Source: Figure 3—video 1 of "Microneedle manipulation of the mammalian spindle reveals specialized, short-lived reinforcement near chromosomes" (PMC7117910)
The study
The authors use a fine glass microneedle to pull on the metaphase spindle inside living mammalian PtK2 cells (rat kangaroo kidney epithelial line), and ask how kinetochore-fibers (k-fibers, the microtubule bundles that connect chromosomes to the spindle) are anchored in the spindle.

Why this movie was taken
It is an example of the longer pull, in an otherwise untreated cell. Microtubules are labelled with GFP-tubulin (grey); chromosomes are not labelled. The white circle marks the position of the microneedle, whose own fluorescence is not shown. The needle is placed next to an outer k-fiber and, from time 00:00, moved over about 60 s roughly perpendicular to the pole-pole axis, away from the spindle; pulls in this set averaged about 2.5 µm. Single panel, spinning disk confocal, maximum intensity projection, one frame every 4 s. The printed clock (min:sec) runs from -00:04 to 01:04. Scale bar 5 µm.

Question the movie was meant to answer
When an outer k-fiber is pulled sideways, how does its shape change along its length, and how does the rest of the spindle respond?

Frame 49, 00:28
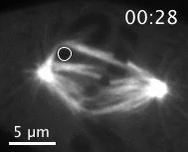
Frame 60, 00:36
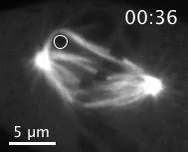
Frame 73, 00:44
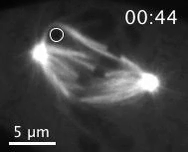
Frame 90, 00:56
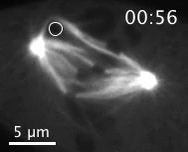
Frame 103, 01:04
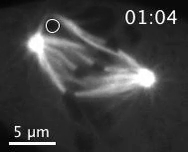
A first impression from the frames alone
The pulled k-fiber splits into two strands, and the brighter inner strand runs on into the bridge. Frames: early on, the k-fiber is one broad band with a blunt end, and a thinner bundle leaves its inner edge. From about 00:36, and most clearly from 00:48, the end looks split. A sharp inner strand curves smoothly from the needle side across the gap to the probable sister. A dimmer outer strand stops beside the dark chromosome-like body. The reverse bend lies about where the strands part. Inference: the load may run mainly through microtubules continuous or crosslinked with the bridging fiber, so the bend may mark partial unzipping of bridge from kinetochore-ending microtubules. The notes treat the bundle as a tether but do not consider load sharing or unzipping within the k-fiber.

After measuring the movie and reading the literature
Pulled spindle fibre shows two strands near chromosome
In one cell, a chromosome fibre pulled sideways shows two side-by-side strands near the chromosome, one of which runs on towards the sister fibre, but that strand was visible before the pull and the authors had already marked it in this cell, so tearing apart is not shown.

What goes against the finding comes first. Before the pull, the two strands in this cell already fit as 0.53 um apart near the blunt end and 0.50 um apart 2.1-2.6 um behind it. The late pull gives 0.53-0.63 and 0.45-0.52 um at the same places. Most of the apparent split is a return to the resting arrangement after a spell, 4-16 s, when the strands were hardest to tell apart. The tests that unzipping needs (z-stack, kinetochore and PRC1 labels, force, more cells) could not be run.

What is seen: near the chromosome the pulled fiber has an outer bundle that stops beside the dark body and a thinner inner strand that continues across the gap towards the probable sister. That inner strand is visible by eye in 18 of 18 independent exposures. The two-strand profile, mostly a peak with a shoulder, is present in the 9 exposures from 32 s. Near-tip separation exceeds the resting value by 0.05-0.10 um in only the last 3 exposures, below the optical resolution, and edge width shows no trend with load. The bridge neither grows nor clearly brightens, and the inner strand is already the brighter one at 4-12 s. The fits suggest both strands bend in reverse from 48 s; the outer edge suggests less. Which strand bears load is untested.

Other movies: a second strand under pull appears in 3 of 3 other control movies, one by fit, one by eye, one by the authors' arrow. In the one other control cell that I fitted, it was not evident at rest, which favours exposure or opening by the pull in that cell, and limits my resting-pair reading to this one. In the single PRC1-depleted movie the pulled fiber is narrow and single, but a neighbouring strand is fitted before the pull, so this is weak support.

The paper already marks this strand. Figure 3B is this cell, with 'non-kMT exposed' at 00:48 and 01:04; a supplement measures contact-to-bend distance in 14 cells, and the text says these contacts may reinforce the fiber. Figure 3-figure supplement 2 and Figure 4 were not opened. The bridge junction was described in 2016, and detachment under needle load was considered and not favoured in 2022.

Conclusion: two strands confirmed in one cell and already annotated by the authors. A k-fiber beside a pre-existing bridge is the likeliest reading (0.75). Load sharing and unzipping remain untested guesses (0.1 for any new opening beyond rest).

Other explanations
1. Load-driven partial unzipping. For: near-tip separation rises from 0.42-0.47 um (4-16 s) to 0.58-0.63 um (56-64 s), and the resolved stretch lengthens between 32 and 64 s; in fig1-video1 a second strand is fitted only under pull (1 of 1 cell). Against: pre-pull values 0.53 um near the tip and 0.50 um at 2.1-2.6 um; edge width shows no load trend; the 2022 model of related pulls infers no significant detachment, though under its own assumptions. About 0.2.

2. Rotation or focus change of two projected strands. For: one slice or 3 z-slices, with needle-induced height changes acknowledged; the fitted FWHM 0.5-0.8 um behind the tip goes from 1.2 um (-4 s) to 0.72 (8-12 s) to about 1.1-1.3 (40-48 s), not following load monotonically. Against: no z data here, and near-tip separation drifts upward over 32-64 s. About 0.6 as the main cause of changing visibility; compatible with the best explanation.

3. Two overlapping k-fibers. For: no kinetochore label. Against: the inner strand has no blunt end in the gap. About 0.1.

4. Codec or repeated-frame artefact. Against: 9 independent late exposures. About 0.02.

5. Local dimming of the outer bundle. For: band signal 2-3 um behind the tip falls. Against: 3-4 um behind the tip it does not. Minor.

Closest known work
NEAREST: PMC7117910 (source, opened in passages and figures): the same strand in the same cell, labelled non-kMT exposed, with contact-to-bend distance in 14 cells. What is left: separation against time in one cell, which does not clearly exceed its pre-pull value.

PMC9642996 (opened in passages): k-fiber model with control and FCPT pulls; reports bridging-fiber junction distances in PtK2 and compares elastic anchorage with force-threshold detachment, favouring no significant detachment. Differs: inferred from fiber shape, not from strand separation. It shows that detachment under load was already considered.

PMC4728446 (opened in passages): bridging fiber in HeLa and PtK1, model junction 0.75 um from the kinetochore, bridge on the inside in the central region; k-fiber and bridge move together after laser cutting, and separated in four cells used for intensity measurement. Differs: laser cut, not needle.

PMC5845649 (opened in passages): review; junction about 1 um from the kinetochore.

PMC7924949, PMC9640188: seen in search only, not opened; PRC1 and augmin affect bridging fibers.

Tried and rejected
Tests the unzipping claim needs and that could not be run: a z-stack, kinetochore and PRC1 labels, a force readout, and the same fit over time in fig3-video2, fig2-video1 and more cells (no tool calls left).

Free-width two-Gaussian fits were dropped because of fit bounds. The valley test rarely found a dip. Edge width showed no load trend. Poleward movement of the split point was dropped: 0.50 um at 2.1-2.6 um both at -4 s and late. Late brightening of the inner strand was dropped: it is as bright at 4-12 s. Bridge growth was rejected: signal roughly flat. 'Only the inner strand bends' is unsettled: fits say both bend from 48 s, the outer edge says less.

PRC1 cell: pulled fiber 0.52-0.65 um wide 0.3-1.3 um behind its tip in 3 pulled frames, against 0.58-1.02 um in the main cell. The fit still returns spurious second peaks there (amplitude 6-28, with one 45/28), and its pre-pull frame returns a real-looking neighbour (40/72, 54/80), so one cell is only supportive. Its bridge peak is 26-38 in 3 frames, and the measurement failed (5) in the fourth; display scales differ between movies. Fig1-video1 widths vary widely (0.56-0.98 um). Strip anchors were placed by hand.

